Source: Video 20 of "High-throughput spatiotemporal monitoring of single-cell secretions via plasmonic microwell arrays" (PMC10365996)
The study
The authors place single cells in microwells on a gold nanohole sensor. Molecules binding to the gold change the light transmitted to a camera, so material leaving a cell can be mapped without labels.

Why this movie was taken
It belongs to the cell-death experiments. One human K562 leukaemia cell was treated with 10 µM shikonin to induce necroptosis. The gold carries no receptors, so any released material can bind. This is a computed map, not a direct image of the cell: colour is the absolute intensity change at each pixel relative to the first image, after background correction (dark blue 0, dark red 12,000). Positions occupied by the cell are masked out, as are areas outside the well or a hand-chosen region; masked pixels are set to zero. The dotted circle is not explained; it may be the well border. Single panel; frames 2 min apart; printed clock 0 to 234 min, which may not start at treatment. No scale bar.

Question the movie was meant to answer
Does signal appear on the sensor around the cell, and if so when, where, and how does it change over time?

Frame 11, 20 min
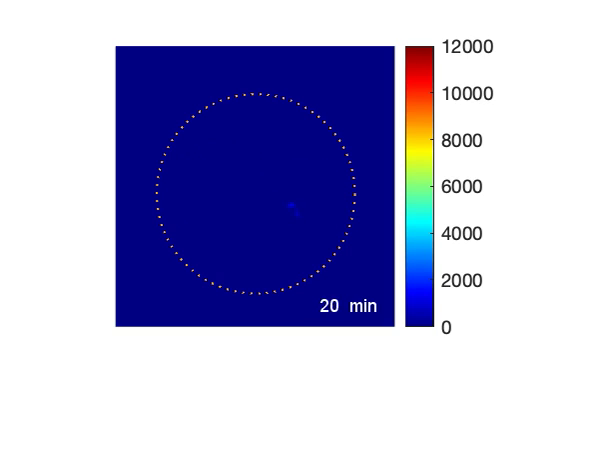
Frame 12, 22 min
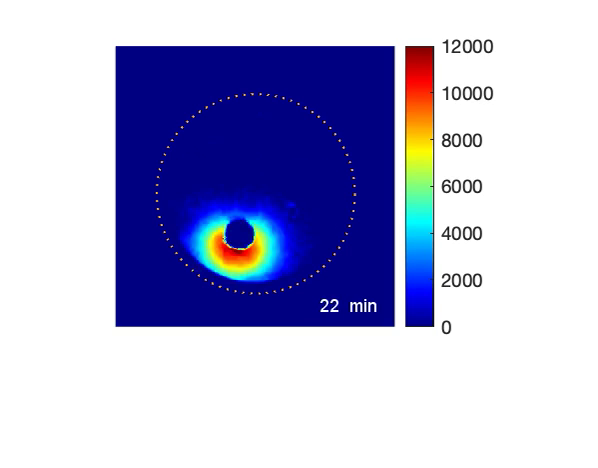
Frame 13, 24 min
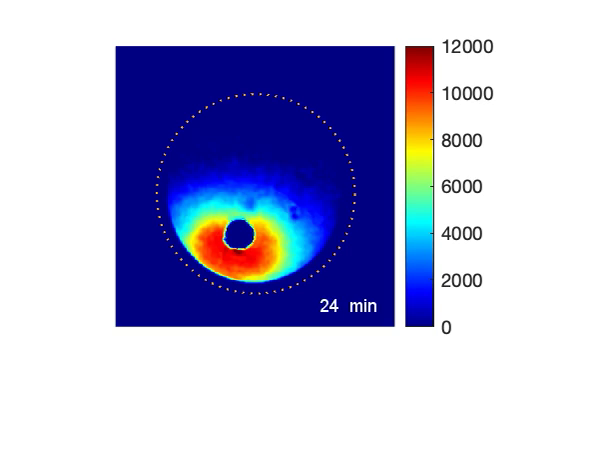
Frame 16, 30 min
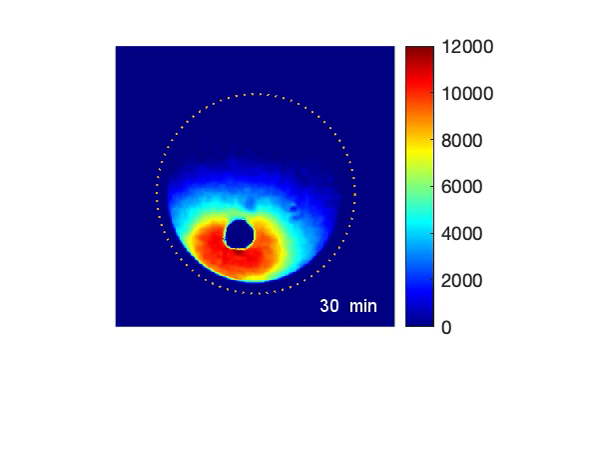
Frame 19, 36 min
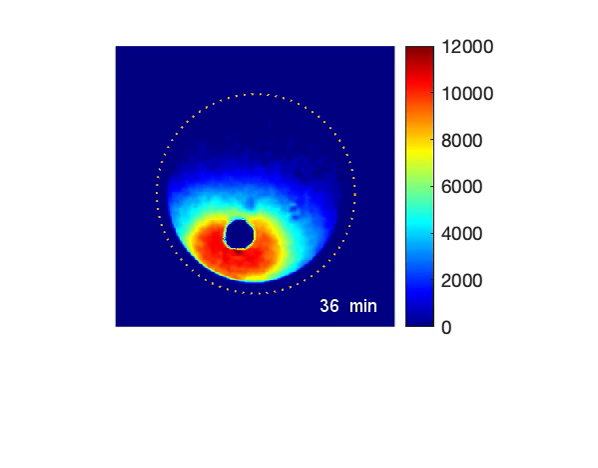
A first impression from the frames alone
A spill of a few minutes is captured locally and leaves a steep, lasting footprint instead of coating the well. Seen: almost no signal at 20 min, a steep halo at 22 min, more than twice the total at 24 min, then nearly no spread by 36 min while the far side stays near zero. Established: free soluble protein should cross a small well in about a minute, and bare gold binds protein strongly. Inference: the dying cell's detectable contents were captured near the source, either because capture outruns diffusion or because what leaves is bulky or gel-like (chromatin, cytoskeletal remnants, protein complexes). If so, the footprint records mobility and stickiness as well as release, and fast, poorly sticking danger signals could escape detection.

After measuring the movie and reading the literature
Dying cell's spill sticks close to home
In both necroptotic leukaemia cells examined, the contents that the gold sensor detected landed within a few minutes in a steep patch around the burst cell and largely stayed there for hours, a pattern that a model with ordinary sticky, diffusing protein can produce, although the kind of material was never tested.

The tests that would settle the cause, a dying cell over passivated gold, labelled cargo or faster imaging, are not in this paper's data. What follows separates what is seen from what is inferred.

Seen: a leukaemia cell in necroptosis collapses, and within two to four minutes the sensor around it changes in a steep patch. Decoded signal is at the floor at 20 min, 2.8e7 at 22 and 6.5e7 at 24 min, then only 9% higher by 36 min; the pattern at 234 min still correlates 0.99 with that at 24 min. Two of two necroptotic cells show the abrupt local halo, but the second later grows, so the fixed patch holds in one of two. The single apoptotic cell lacks it.

The map is subtracted, masked and hand-cropped, which could manufacture an empty far side. The unsubtracted optical movie shows the same halo. Lamp drift, with far-side residuals up to -6.2 grey levels, still allows a faint coat of about a tenth of the near signal. The authors' non-zero area is about 70% of the floor, so 'steep' is right and 'small' is not.

Inferred: the first reader argued that soluble protein should cross the well in a minute, so a patch demands fast capture or bulky cargo. With a capturing floor and an open top, transit time does not predict an even coat. A three-dimensional model with free protein reproduces images at both 22 and 26 min, but only if material emerges about 16 um wallward of the cell; release from the cell centre fails. Diffusion coefficients from 8 to 60 um2/s fit about equally, which overturns my earlier one-sector preference for free protein. So ordinary protein is sufficient, not proven, and slower complexes remain open. A spread of chromatin is less likely: in one necroptotic K562 cell stained DNA stays a compact spot, and histone H3 hardly left L929 cells. Saturation may flatten the top, but the second cell's later rise shows its sensor was not full.

The paper already shows the step, asymmetry and plateau in Fig. 5b, e and h and proposes non-uniform pores. It reads the burst as reaching longer distances. The remaining addition is modest: on a sticky sensor, release area reflects dose, stickiness, direction and mobility, and is not a range of signalling. Capture competing with diffusion is established for single-cell wells. Whether weakly sticking danger signals escaped cannot be told.

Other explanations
Bulky, slow or gel-like cargo, about 20%. For: D = 20 and D = 8 fit as well as free protein. Against: D = 3 was poor in the one-sector fit (RMS 2.46; not rerun on whole images); no strands in the optical movie; Supplementary Fig. 12 shows dye-stained DNA as a compact, cell-sized spot in one necroptotic K562 cell, against chromatin spread over tens of um; histone H3 was not or only marginally released in necroptotic L929 cells (other cell type and trigger). Slow protein complexes are not excluded.

Optical or analysis gradient, about 10%. For: absolute difference, subtraction of reference mean + 3 SD, hand-drawn ROI and optional removal of distant clusters all favour a clean far side; no inert-dye or passivated control. Against: seen without those steps, starts with the collapse, absent in the apoptotic map.

Directional release or flow, likely as a contributor (about 70%), about 10% as the main cause of localisation. For: signal centroid is 16.5 um wallward of the cell at 22 min and 11 um at 26 min. The model's own reflecting wall does not reproduce this without a shifted source. The authors already propose non-uniform pores.

Saturation alone, about 5%; contributory. For: near-cell signal stops rising while mid-radius fills. Against: in the second cell near-cell grey change goes from about -50 at the burst to -73 at 602 min, with about 11 of that being whole-well drift, so its sensor was not full at the burst.

Percentages overlap where causes can act together.

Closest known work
Nearest: PMC10365996 (source, opened): the same step, asymmetric halo and plateau. Left as new: only the reading that capture, dose and mobility jointly set the footprint, so release area is not signalling range.
PMC6203740 (opened, passages): necroptotic HMGB1-mCherry release in burst (7.1 min) or sustained (109 min) modes by TIRF. Same: minutes-long burst and two modes. Differs: antibody capture of one protein, L929 cells; no lateral footprint analysis in the passages read.
PMC4634505 (opened, passages): diffusion versus capture kinetics for proteins secreted from single cells in microwells. Same: governing physics. Differs: microengraving, continuous secretion, specific antibodies.
PMC6551708: search listing only, not opened.

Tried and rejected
Mask, ROI or subtraction as sole cause of the clean far side: rejected from unsubtracted Video 19, with a limit near 10%. Duplicate frames: none. Cell-centred well model: far tail too high at strong capture, replaced. First 3D run failed on missing values. One-sector fit: favoured D = 60, but that preference did not survive a whole-image, two-time fit with 54 settings. Release from the cell centre: rejected (RMS about 6.7-7.6 against 3.2-4.4 with a 16 um wallward shift). Saturation alone: rejected by the second cell's later rise. Regressing out lamp drift: left residuals up to -6.2, so no far tail was resolved. The one-minute crossing argument: an even coat does not follow from it when the floor captures and the top is open.

